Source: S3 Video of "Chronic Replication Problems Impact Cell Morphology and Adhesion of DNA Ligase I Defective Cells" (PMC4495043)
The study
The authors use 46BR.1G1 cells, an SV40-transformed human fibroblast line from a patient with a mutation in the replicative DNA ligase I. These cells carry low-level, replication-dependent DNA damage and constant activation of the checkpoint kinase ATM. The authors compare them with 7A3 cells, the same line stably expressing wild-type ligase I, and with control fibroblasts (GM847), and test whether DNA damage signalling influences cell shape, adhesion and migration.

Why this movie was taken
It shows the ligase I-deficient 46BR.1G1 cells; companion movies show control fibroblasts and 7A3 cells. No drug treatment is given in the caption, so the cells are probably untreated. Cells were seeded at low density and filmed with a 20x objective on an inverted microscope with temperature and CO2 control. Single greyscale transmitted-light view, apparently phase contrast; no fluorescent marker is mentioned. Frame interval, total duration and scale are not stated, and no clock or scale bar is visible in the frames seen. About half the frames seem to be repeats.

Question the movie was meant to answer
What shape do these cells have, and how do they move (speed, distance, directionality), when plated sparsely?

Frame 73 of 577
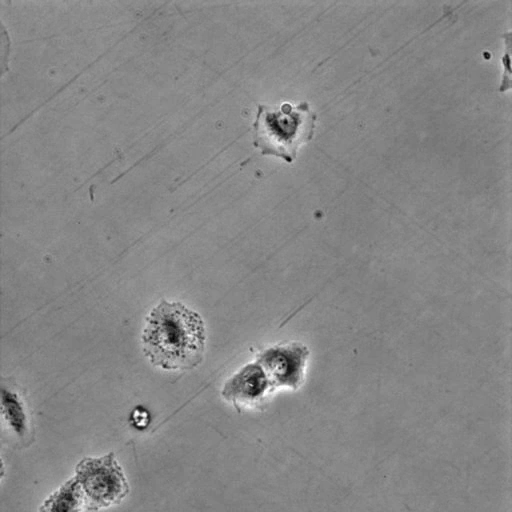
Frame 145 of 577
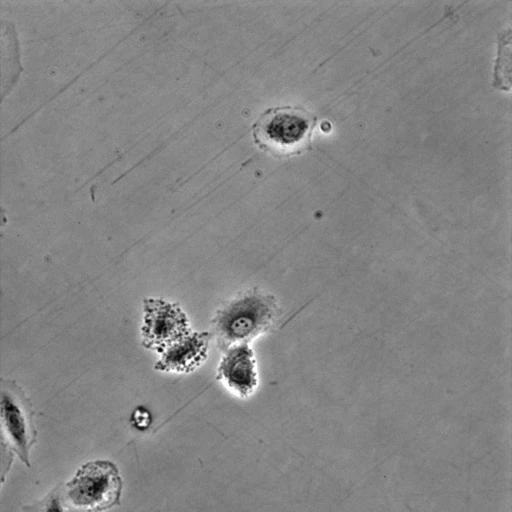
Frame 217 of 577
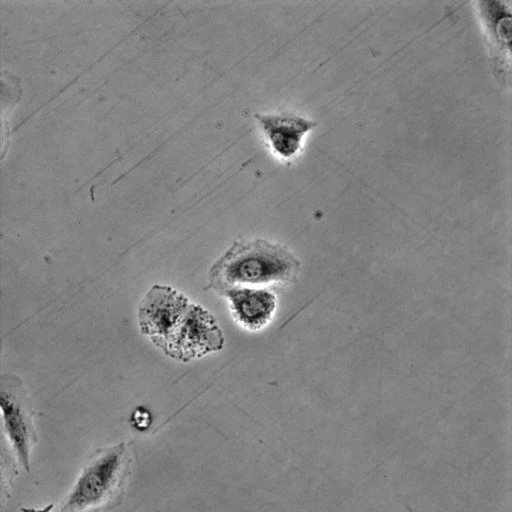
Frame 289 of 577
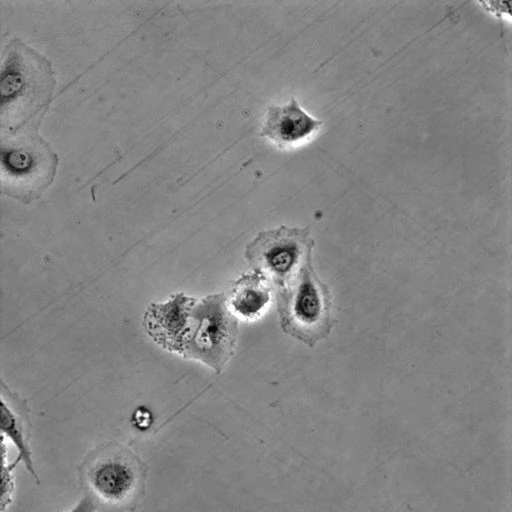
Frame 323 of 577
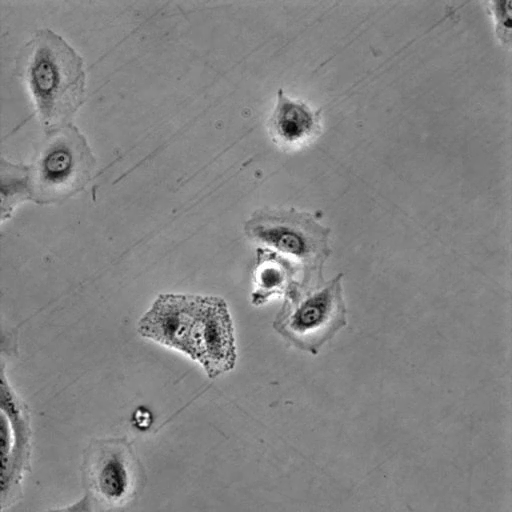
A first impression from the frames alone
A cell carrying a probable engulfed mass closes and reopens its furrow, then lives on as one cell with two nuclei. Frames: the cell takes in a debris clump, then shows one nucleus beside a rounded mass (about 66-116). It rounds for about ten frames (sphere at 297), shows two lobes across a bright cleft (313-314), and becomes one round body again (323). It re-spreads with two nucleolus-bearing nuclei and a smooth body without nucleoli (387-577). The other mitoses here stay spherical for roughly four to six frames where this was followed. Known: trapped fibres can block cytokinesis (PMC5355243), and chromatin bridges can also destabilise a furrow. Inference: an intracellular obstacle and unligated replication intermediates are rival causes, and either could make ligase-deficient cells tetraploid. This is one case against seven completed divisions.

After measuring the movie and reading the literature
Debris-swallowing cell fails to divide, gains two nuclei
In one filmed case, a human fibroblast that appears to swallow a clump of cell debris later tries to split in two, pulls back into one cell, and carries on with two nuclei lying against a leftover round body.

What cannot be tested comes first: nothing here labels chromatin, membrane or the furrow, and there is one case. The event is well seen; its cause is not.

The compact partner of a touching pair meets a loose clump of debris. Over frames 20-30 the clump is drawn in and compacted, and by 42 the cell holds a nucleus with nucleoli beside a rounded refractile mass about as large as the nucleus. At 78-116 one nucleus and one mass are plain. The cell then stays thick and granular, and its contents cannot be read reliably until it enters mitosis.

It rounds at about 295 and is a sphere until 307. It then elongates, blebs, and at 313-314 shows two dark lobes across a bright cleft, still joined below. At 315-316 the cleft closes. One body stays rounded until about 328 and re-spreads. Two pale nuclei emerge beside a dark mass, and from about 456 to the last frame two nuclei with nucleoli abut a smooth body inside one outline. Both neighbours keep their own nuclei, so fusion is unlikely. A visible cleft followed by two nuclei favours furrow regression over slippage.

One of seven mitoses followed in this movie failed; the other six gave two cells, after four to nine spherical frames. The focal cell, at 11-13, is the longest but close to the range. Another pair overlaps like a false binucleate cell for 300 frames before separating, a real warning; the focal nuclei show no dividing line over about 235 frames.

The cell seen to ingest a clump is the one that failed, but that coincidence has a one-in-seven chance. I did not score the other six for inclusions, a neighbour that handled a second clump still divided, and the body is not resolved in the cleft. A trapped object is an established cause of binucleation: asbestos fibres, and cell-in-cell bodies with long mitosis. Unresolved DNA in ligase-deficient cells, or sporadic failure in a transformed line, fit too. The companion movies do not settle it: two 7A3 divisions followed both completed, neither with a true inclusion.

The text passages read concern shape, adhesion and migration; keyword searches found no mention of division failure or debris. Figure 1A seems to include the binucleate cell without comment; S1 and S2 Figs were not opened. No report in this line was found. I rate it a real single example of a known kind of event, and weak evidence about ligase I.

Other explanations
Causes, given failure: 1) Unresolved DNA from ligase I deficiency. For: genotype, long rounding; abandoned cytokinesis with unresolved bridges is reported (PMC12217976, abstract only). Against: 6 of 6 other mitoses of the same genotype completed. About 20%, not testable here. 2) Sporadic failure in an SV40-transformed line, or crowding by two touching neighbours. Not excluded; about 35%. 
Other events: 3) Mitotic slippage without anaphase. Against: elongation, two lobes, two similar nuclei; no chromatin label; about 5%. 4) Fusion, or two overlapping daughters taken for one. Both neighbours keep their nuclei. Overlap is a real trap: the pair born at 128 looks like one binucleate sheet until about 430, then separates, so a 300-frame overlap is possible in these cells and counts against certainty here. The focal nuclei were followed about 235 frames (340-577) with one outline and no dividing line; about 5%. 5) Two nuclei already before mitosis. Against: one nucleus at 78-116, no round-up until 296; the obscured stretch leaves about 2%. 
6) The mass is a live entosed cell: disfavoured by the visible debris uptake.

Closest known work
PMC5355243 (opened), nearest: asbestos fibres trapped by the furrow block cytokinesis; live imaging shows bridge regression and binucleate cells. Same outcome and proposed mechanism; differs in object (fibre, not cell debris) and cells. 
PMC9816111 (opened): cell-in-cell bodies inside dividing mouse progenitors, mitosis 76 versus 55 min with and without, abnormal cytokinesis. Differs in entosed bodies and tissue. It cites Krajcovic 2011, which from background knowledge reports engulfed cells blocking cytokinesis; not found, not opened. 
PMC5127043 (abstract only): internalised nanoparticles give binucleated macrophages. 
PMC12217976 (abstract only): unresolved bridges, supports the rival. 
No hit on 46BR.1G1 cytokinesis failure. Left as new: only one unlabelled example with ingested debris in this line.

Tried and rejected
Repeated-frame artefact (none). An automatic bright-halo detector found mitoses, but also dead cells and halos, so outcomes were read by eye. The top cell that rounds at 451 was checked as another mitotic failure: it collapses abruptly and stays shrunken to 577, so it looks like death. The pair born at 128 was checked as a second failure: it cleaves, overlaps and later separates with a tether, so not counted. The 7A3 bead cell was rejected as an inclusion control because the bead sits outside the outline at 220 and 290. A search for corpse engulfment causing cytokinesis failure found nothing direct. Minutes were not calculated because no interval is stated.

